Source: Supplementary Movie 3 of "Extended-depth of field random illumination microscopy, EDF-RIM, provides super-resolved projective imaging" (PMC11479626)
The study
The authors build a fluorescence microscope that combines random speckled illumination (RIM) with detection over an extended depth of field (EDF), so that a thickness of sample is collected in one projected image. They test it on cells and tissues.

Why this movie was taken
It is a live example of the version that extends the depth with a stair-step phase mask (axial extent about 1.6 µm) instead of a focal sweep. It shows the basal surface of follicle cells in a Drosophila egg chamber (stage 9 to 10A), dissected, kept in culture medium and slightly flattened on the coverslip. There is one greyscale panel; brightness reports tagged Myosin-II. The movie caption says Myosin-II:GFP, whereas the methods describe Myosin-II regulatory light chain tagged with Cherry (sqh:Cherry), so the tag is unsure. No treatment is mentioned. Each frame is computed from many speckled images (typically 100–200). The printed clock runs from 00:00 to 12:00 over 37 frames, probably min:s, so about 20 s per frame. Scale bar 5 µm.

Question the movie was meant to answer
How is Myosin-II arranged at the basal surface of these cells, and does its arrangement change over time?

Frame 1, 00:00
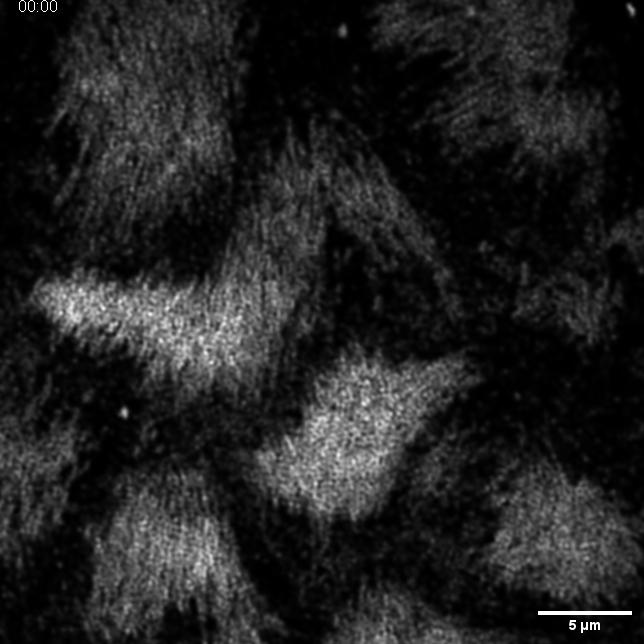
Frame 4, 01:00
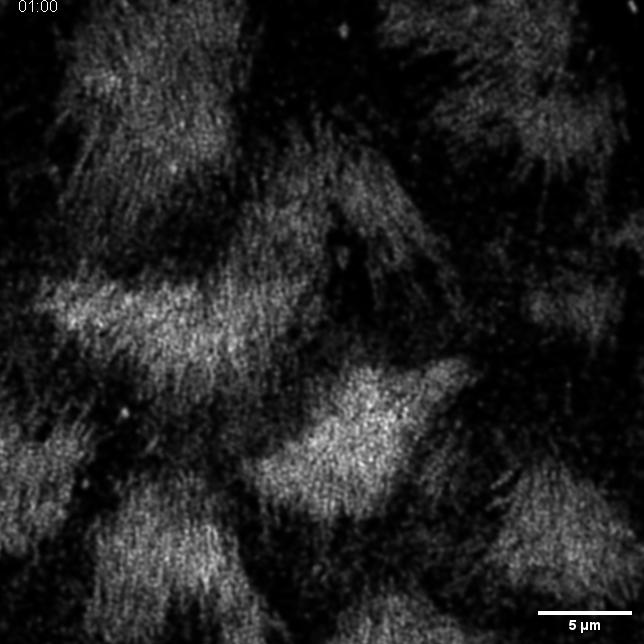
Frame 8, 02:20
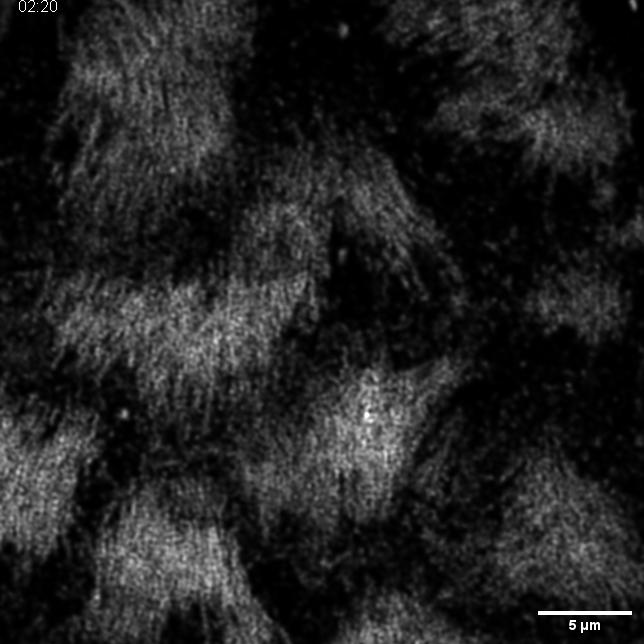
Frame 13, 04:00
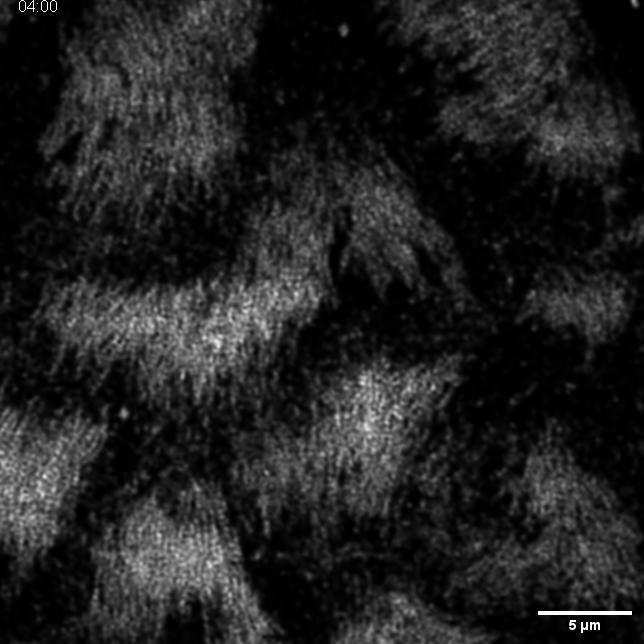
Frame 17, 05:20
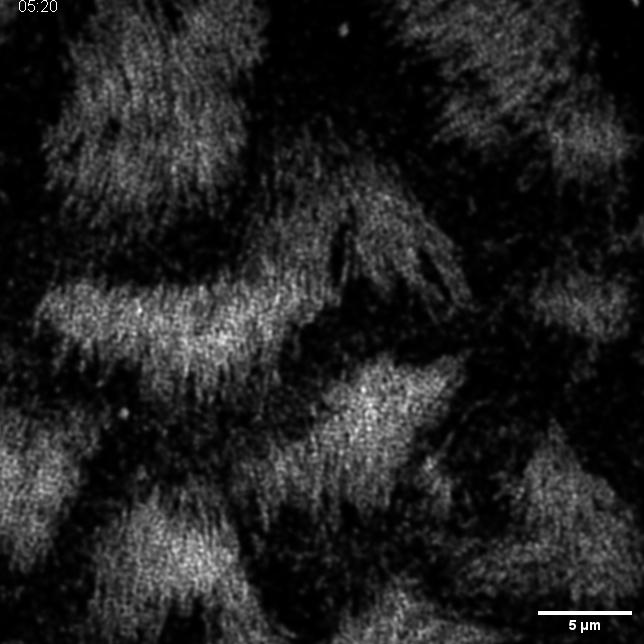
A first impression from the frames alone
Myosin peak alternates between the two halves of one band. Seen: the far left end is rich at 00:00, poor around 02:00-03:40, rich about 05:20-09:00 and poor again at 12:00. The middle and right part is brightest near 04:20, thinner near 08:20-08:40 and dense again at 12:00. The peak therefore goes left, right, left, right in twelve minutes, on a time scale close to the known whole-cell pulse. Inference: if this is one cell, myosin moves or is activated as a seesaw, with two half-cell domains out of phase, instead of as a single cell-wide pulse. Competition for a limited myosin or ROCK pool, or mechanical pulling between the domains, could do this. Two cells in contact would look the same.

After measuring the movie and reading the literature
Two ends of a myosin band pulse asynchronously
In one band of contractile fibres at the base of a fly egg chamber, the left and right ends brighten about two to three minutes apart, partly because the band narrows and widens, and the film cannot show whether the ends belong to one cell or to two neighbours pulsing independently.

Basal stress fibres of stage 9-10 follicle cells carry myosin that rises and falls every six to eight minutes and contracts the cell along the fibres. The first reader saw the bright spot in one band move left, right, left, right and proposed a seesaw between two halves of a cell. The test this claim needs first, a membrane marker, does not exist in the film. Everything below is one band, one movie and about 1.3 cycles.

The result against the claim: cut into two equal halves, the band's halves rise and fall together (r 0.55-0.69), as do 7 of the 8 other regions treated the same way. Alternation is seen only between the far left end and the right end. There it is real. The left peak goes 147, 80, about 130, 78 while the right part peaks near 04:40 and dips near 08:00-09:00. Their ratio swings 1.2, 0.65, 1.16, 0.6 whatever the smoothing or background. A ratio matters because frame means are held within 0.4 %, suggesting equalised intensities.

Three details change its meaning. The middle follows the left, so the change of timing lies near x 200-220, and the right part is active with the patch climbing into the arch. The ends are lagged rather than opposed: both dim at first, and later the right leads by two to three minutes. And the left end narrows as it brightens (4.7 to 2.3 um): width accounts for 53-80 % of its peak variation, summed signal for the other 20-47 %. Thus compaction of fibres explains half or more; some gain and loss of signal remains, and nothing shows myosin crossing from one end to the other.

Is the lag special? About a fifth of patch pairs, near or far, match it equally well. Independent oscillators would often look like this.

One cell or two? I looked for a border and found no gap deeper than 15 % in the band, whereas two gaps between patches are 68 % and 89 % deep. That counts against two cells. The 28 um ribbon beside patches of 10-12 um, and its blocks of shared activity, count for them. I keep two asynchronous neighbours slightly ahead, about 50 to 40.

The paper uses these movies for mini-filament rotation and plots no oscillation in the text, Fig. S5 or pages SM3-SM4. The nearest published result is asynchrony between whole cells, with junction-to-centre flow inside cells. New here is only a lag along one unsegmented band; its cause is untested.

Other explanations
1. One cell with groups of fibres contracting in sequence (about 40 %, including 25 % for a real right-to-left progression). For: no gap; right leads by 2-3 min; published ROCK and Myo-II flow shows uneven timing inside cells. Against: equal halves of the band are positively correlated and so are 7 of the 8 other regions; the lag is no more striking than in a fifth of unrelated pairs.
2. Seesaw from competition for a limited myosin or ROCK pool (under 5 %). Needs opposite changes of summed signal in the two ends: after detrending these give r 0.30, and both fall together at first. At later lags they do oppose (-0.78 at 6 frames), as expected for any lagged oscillation. Equalised frame means could also fake compensation.
3. Mechanical pulling between domains (about 2 %, as main cause). Fits the width changes; untested.
4. Display scaling, bleaching, drift or local focus (about 4 %). The ratio resists scaling and settings, and drift correction keeps the result on width and sum; local focus or tilt was not tested.

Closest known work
Nearest: PMC7961075 (review, passages opened): basal MyoII oscillations contract stress fibres and are asynchronous between cells; coupling of neighbours is unclear. Same: fibre contraction and asynchrony. Differs: whole cells.
PMC5865161 (opened): ROCK then Myo-II flow from basal junction to cell centre, period about 7 min. Same: uneven timing inside a cell. Differs: junction to centre, not end to end.
PMC7174421 (passages): discussion mentions Myo-II phase waves along the egg chamber as future work. Differs: tissue scale.
PMC4759631 (passages): 6-8 min oscillation in its model of wild-type cells.
PMC7263567 (passages): myosin level goes with basal contraction.
PMC5399299 (passages): adhesion controls medial versus junctional myosin.
PMC11001887 (passages): later-stage pulses during cell spreading.
He et al. 2010 not opened; known only as cited in PMC7961075.
Left as new: only a 2-3 min lag between the ends of one continuous, unsegmented band, in one example.

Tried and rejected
Middle joined to the right part: rejected, it follows the left. Strict antiphase: rejected. Equal-halves alternation: rejected, r 0.55-0.69. My first statement that the left summed signal hardly changes: narrowed, it carries 20-47 % of the peak variation. Cell border by gap: none found, positive controls found at 68 % and 89 %. Cell border by fibre angle: angles vary between epochs without a consistent step, inconclusive. Lag as special: failed, 20-23 % of patch pairs match it. Centre cell as second example: one end dims more (127 to 63) but halves correlate, r 0.76.

